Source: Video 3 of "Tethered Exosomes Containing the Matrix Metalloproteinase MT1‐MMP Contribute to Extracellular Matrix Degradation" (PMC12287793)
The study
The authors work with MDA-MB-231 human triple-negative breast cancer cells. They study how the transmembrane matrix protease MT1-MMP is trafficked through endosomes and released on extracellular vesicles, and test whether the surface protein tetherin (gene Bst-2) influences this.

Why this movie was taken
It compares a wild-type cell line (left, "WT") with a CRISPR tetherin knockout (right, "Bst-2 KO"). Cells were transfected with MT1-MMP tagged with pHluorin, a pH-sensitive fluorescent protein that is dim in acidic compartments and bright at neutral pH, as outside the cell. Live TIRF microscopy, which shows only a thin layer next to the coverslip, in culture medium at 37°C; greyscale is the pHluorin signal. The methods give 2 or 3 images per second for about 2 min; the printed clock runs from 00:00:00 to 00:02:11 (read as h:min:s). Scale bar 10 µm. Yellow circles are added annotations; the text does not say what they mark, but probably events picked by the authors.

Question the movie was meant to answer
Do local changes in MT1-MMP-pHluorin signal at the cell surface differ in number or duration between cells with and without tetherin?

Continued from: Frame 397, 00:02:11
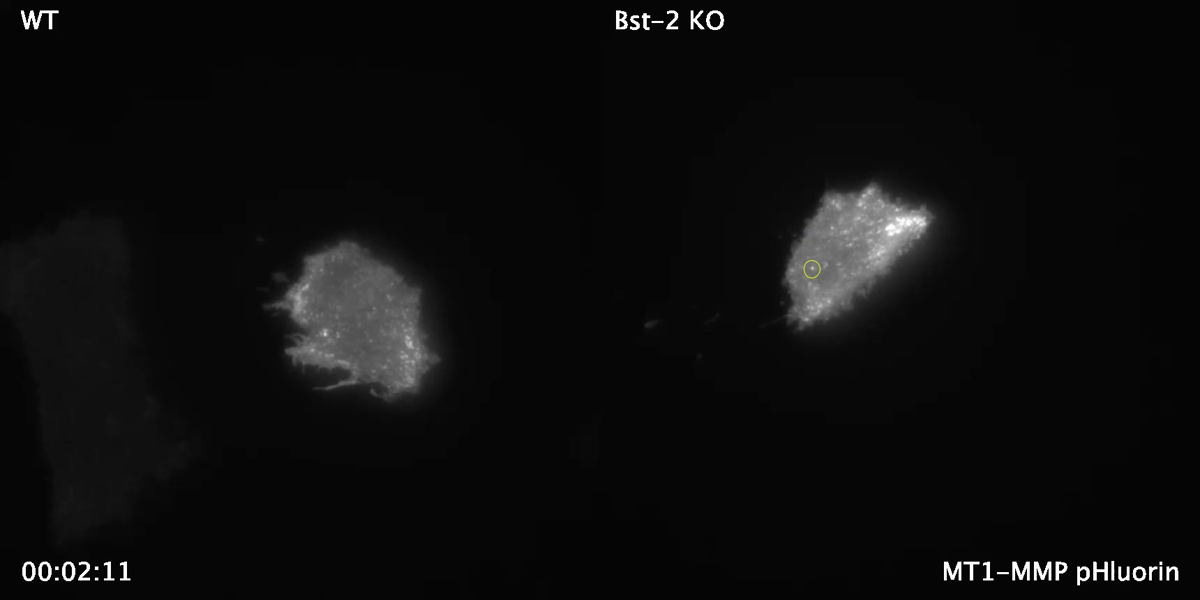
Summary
MDA-MB-231 cells carry the protease MT1-MMP on their surface and, as known from other work, cycle it through acidic endosomes. Fusion there should unmask pHluorin, and the signal then fades as protease disperses, is re-internalised or leaves on vesicles. Both cells kept a diffuse basal pool for 131 seconds with nearly fixed outlines; it dimmed by about 8 to 15%, as did a dim neighbour, probably through bleaching. Puncta appeared abruptly in both. At the wild-type site marked from 0:44 to 1:07, the central punctum rose at 0:45 and was lost by about 1:03, and a brighter neighbour lasted until about 1:13. The knockout's first marked punctum switched on at 1:48, held for under three seconds and dropped abruptly; its second rose in under a second at 2:06 and persisted at the end. Unmarked abrupt appearances included wild-type flashes at about 0:08 and 0:42 and knockout flashes at 0:40 and 1:45, each largely fading within seconds. Near-neutral endosomes entering the TIRF layer could mimic any of these. The knockout corner pool loosened once, regathered and later stretched toward its tip.

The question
The movie answers this only partly: it shows candidate events but cannot establish a tetherin effect. The marked signals last about 18 seconds in the wild type, under three seconds in the knockout, and at least five seconds for the second knockout event, cut off by the movie's end. That direction fits tetherin retaining released vesicles, but unmarked puncta blur it: the wild type shows a flash that halves in about three seconds (0:42), and the knockout keeps a punctum for roughly 22 seconds (1:23 to 1:45). Other work is divided. With the vesicle marker CD63, signals lasted about 19 seconds with functional tetherin against 9 with a mutant that cannot tether in melanoma cells [PMC12712889], while tetherin knockout did not alter CD63 signal duration in an earlier study [PMC5839777]. One cell per genotype, with unequal expression possible and many unmarked candidates in both, supports no conclusion about number or duration.

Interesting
First, the marked knockout signal at 1:48 kept constant brightness and then vanished almost at once, whereas the unmarked ones at 0:42 (wild type) and 1:45 (knockout) faded smoothly. This could separate packets that leave or re-acidify together from protease that disperses after fusion. I am confident of the different time courses but not of the mechanism. Adding a vesicle marker, a lumenal marker that stays bright in acid, and brief acid quenching would test it.

Second, the knockout corner pool loosened at about 0:40 to 0:49, regathered by about 1:00, and stretched to the tip by about 2:04. This could be actin-driven folding over adhesions. I am confident of these shape changes, but not of their cause, and they do not form a regular cycle. Imaging a neutral membrane marker, actin and paxillin together, with actin inhibitors, would test it.

Third, a thin labelled fibre at the knockout cell's trailing end and remnants beyond it stayed fixed throughout, and similar specks lie outside the wild-type cell. They are probably retraction-fibre membrane bound to the substrate, so they need not depend on tetherin. I am confident that the knockout ones are immobile, less so of what they are. CD63 and membrane labelling, electron microscopy and gelatin degradation beneath them would show their identity and activity.

